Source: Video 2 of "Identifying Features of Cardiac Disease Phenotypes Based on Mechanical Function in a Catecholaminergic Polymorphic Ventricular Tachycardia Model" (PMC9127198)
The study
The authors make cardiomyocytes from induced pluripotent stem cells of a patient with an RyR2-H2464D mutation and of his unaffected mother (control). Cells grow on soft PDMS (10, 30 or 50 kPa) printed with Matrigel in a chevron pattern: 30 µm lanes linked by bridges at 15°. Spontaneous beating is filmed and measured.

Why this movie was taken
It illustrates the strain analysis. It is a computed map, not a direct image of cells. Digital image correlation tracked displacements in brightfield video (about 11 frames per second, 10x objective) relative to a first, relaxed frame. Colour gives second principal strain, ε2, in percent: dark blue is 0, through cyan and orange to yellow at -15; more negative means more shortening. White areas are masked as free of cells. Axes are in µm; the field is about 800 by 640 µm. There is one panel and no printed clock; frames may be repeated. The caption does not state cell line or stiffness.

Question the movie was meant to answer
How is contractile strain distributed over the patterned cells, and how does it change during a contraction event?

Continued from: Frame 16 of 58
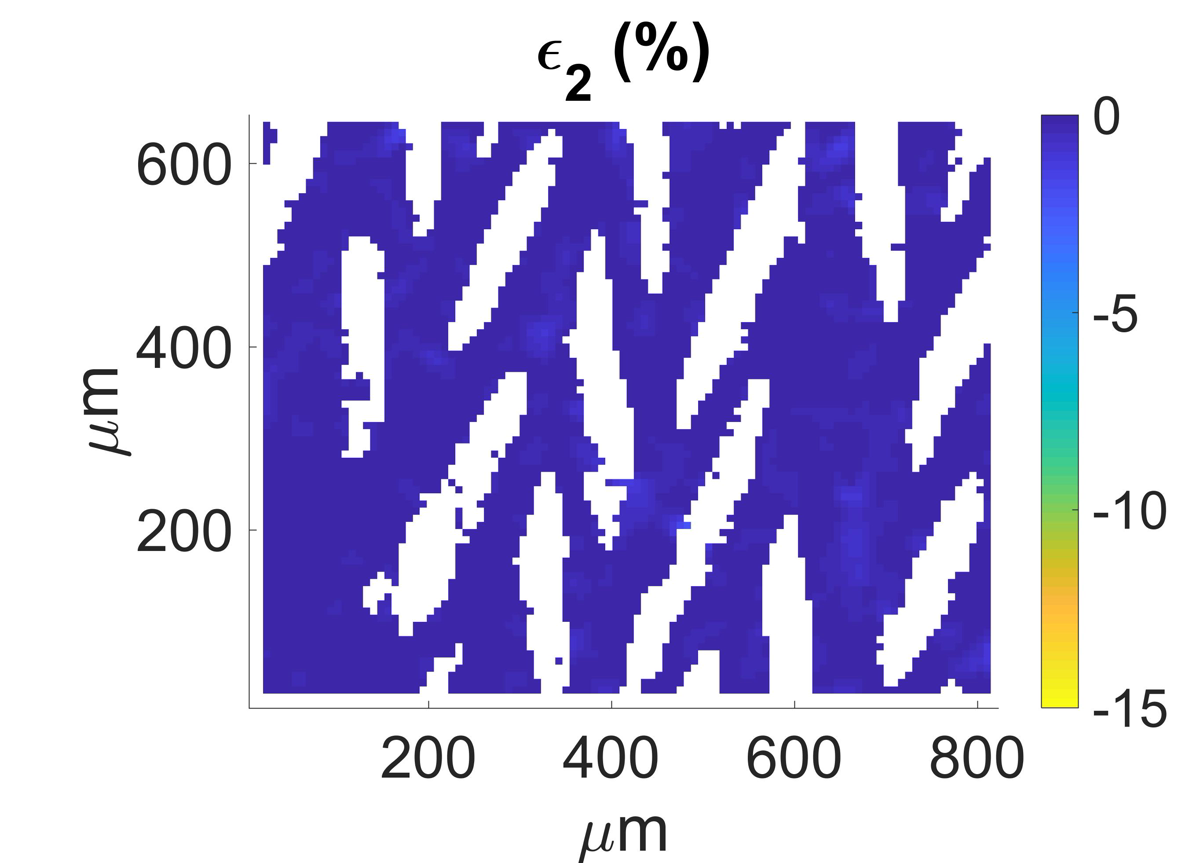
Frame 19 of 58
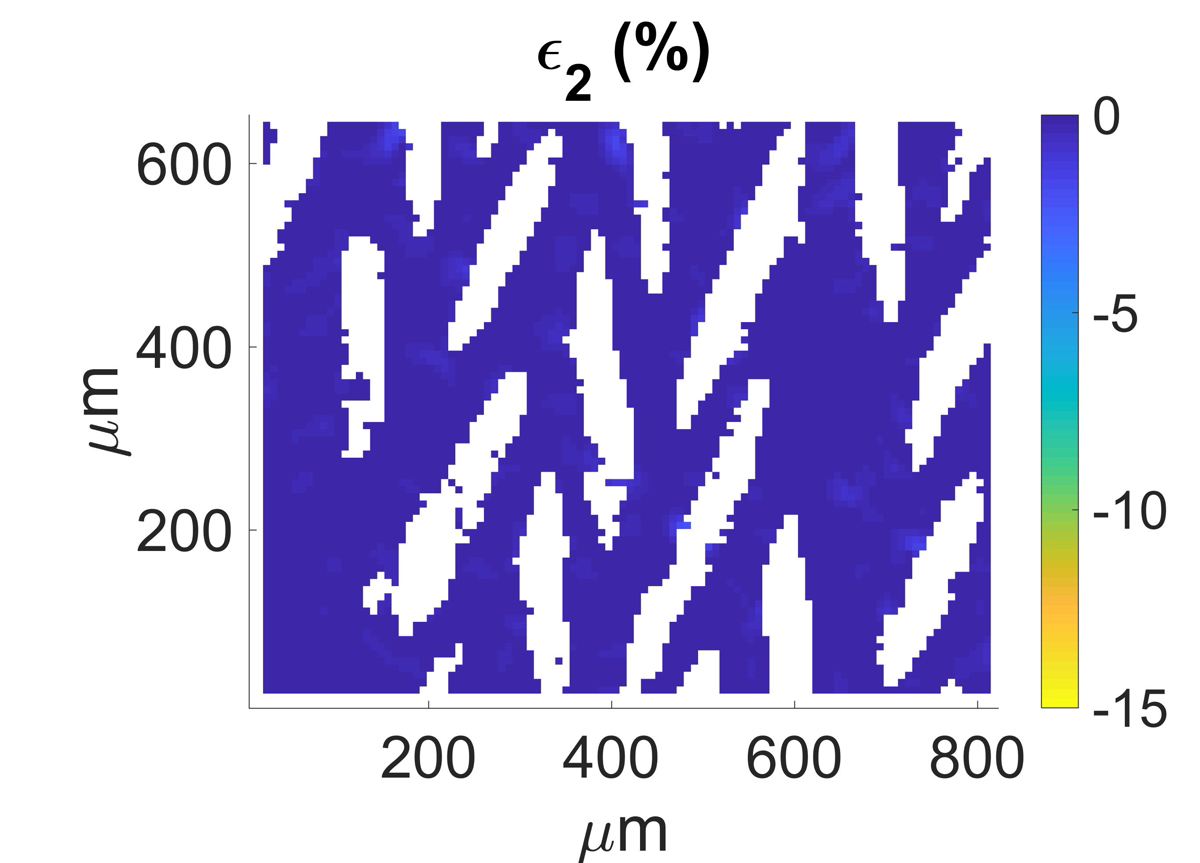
The cardiomyocytes stay in diastole, mechanically quiet in every lane and bridge. The slow site between two central gaps and the lower-right lane lose their last traces of shortening, so even the most sluggish cells now match their neighbours. The few spots at about 1-2%, mostly beside gaps and at the upper edge, brighten and fade separately without building or spreading, as expected of tracking noise.

Strain cannot show what is happening inside the resting cells. In such cells, SERCA refills the sarcoplasmic reticulum during this pause, RyR2 recovers from its refractory state, and the membrane of spontaneously active cells drifts toward threshold for the next action potential. This is also when leaky RyR2 could release calcium and trigger a delayed aftercontraction. None appears here. That is expected if, as the match to Supplementary Video 1 implies, these are control cells. Quiet diastole alone would not prove it: afterdepolarizations appear in CPVT cells even without adrenaline, but only some cells show disturbed calcium cycling (PMC3433449), and small releases could escape a strain map.

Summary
Cardiomyocytes derived from human stem cells form a coupled, branching network on soft PDMS. The gap layout, beat timing and motion match the last 58 frames of Supplementary Video 1, labelled as control cells on 10 kPa, so these are almost certainly unaffected cells. Times assume 11 frames per second. At 0 s (frame 1) the network is relaxed. By about 0.1 s, distant patches shorten together with no visible front, as expected if a shared action potential triggers calcium release and cross-bridge cycling. Shortening peaks by about 0.45 s (frame 6), when active force probably nearly balances the elastic load. By 0.7 s (frame 9) many sites are letting go while lower-right cells hold. Release is fastest around 0.7-0.9 s, probably as calcium falls and the stretched PDMS recoils. By 1.1 s (frame 13) only a few sites remain shortened; almost all recover by 1.4 s and stay quiet to 1.6 s (frame 19). Two more beats start around frames 23 and 43-44, a regular interval of about 1.9 s (roughly 32 per minute), with nearly identical strain maps. Neither complete pause contains an aftercontraction. The last frame steps back to a state like two frames earlier, most clearly at the slow-relaxing site. A frame out of order is likely, but one frame cannot exclude re-shortening. Calcium and voltage were not measured.

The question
The movie answers this largely. Contractile strain is patchy: near peak, ε2 averages about 3%, about a fifth of the mapped area exceeds 5%, about 3% exceeds 10%, and nearly a third stays below 1%. Foci tens of micrometres across reach about 10-13% or the -15% limit. Strain rises almost simultaneously across the field (frames 2-6), then falls more slowly and unevenly (frames 9-16), returning to baseline by frame 19, and the pattern repeats beat after beat. Saturation hides the highest peaks, border values are less reliable, lengthening cannot appear and the shortening direction is not drawn. The map alone cannot show alignment with the lanes, and one recording cannot show any effect of mutation or stiffness.

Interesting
First, a site between two central gaps relaxes several tenths of a second after its neighbours, and shortens slightly further as they let go. It does so in all three beats, so the lag belongs to that site. Cells there may still bear force because calcium removal or cross-bridge detachment is slow; the cause is uncertain. Imaging calcium with strain would test this.

Second, the junction right of centre and most of the lower left barely shorten. Motion in the matching Supplementary Video 1 shows they are not simply still: both move about 2-3 µm near peak and lengthen by about 2-4% along one axis, probably because stronger neighbours stretch them. This makes purely isometric contraction less likely. They may hold weak or misaligned myofibrils, or non-myocytes. Models of stem-cell-derived cardiomyocytes predict such stretching of cells with less calcium by neighbours with more (PMC9299844). α-actinin and troponin staining, with traction microscopy, would separate these.

Third, the pattern partly redistributes: between frames 3 and 9, upper-left patches weaken while a left focus and lower-right cells strengthen. The sequence recurs in later beats, which argues against noise. Stronger or slower cells may re-stretch neighbours, but the mechanism is uncertain. Fast voltage mapping, with laser cuts between patches, could separate staggered activation from mechanical coupling.

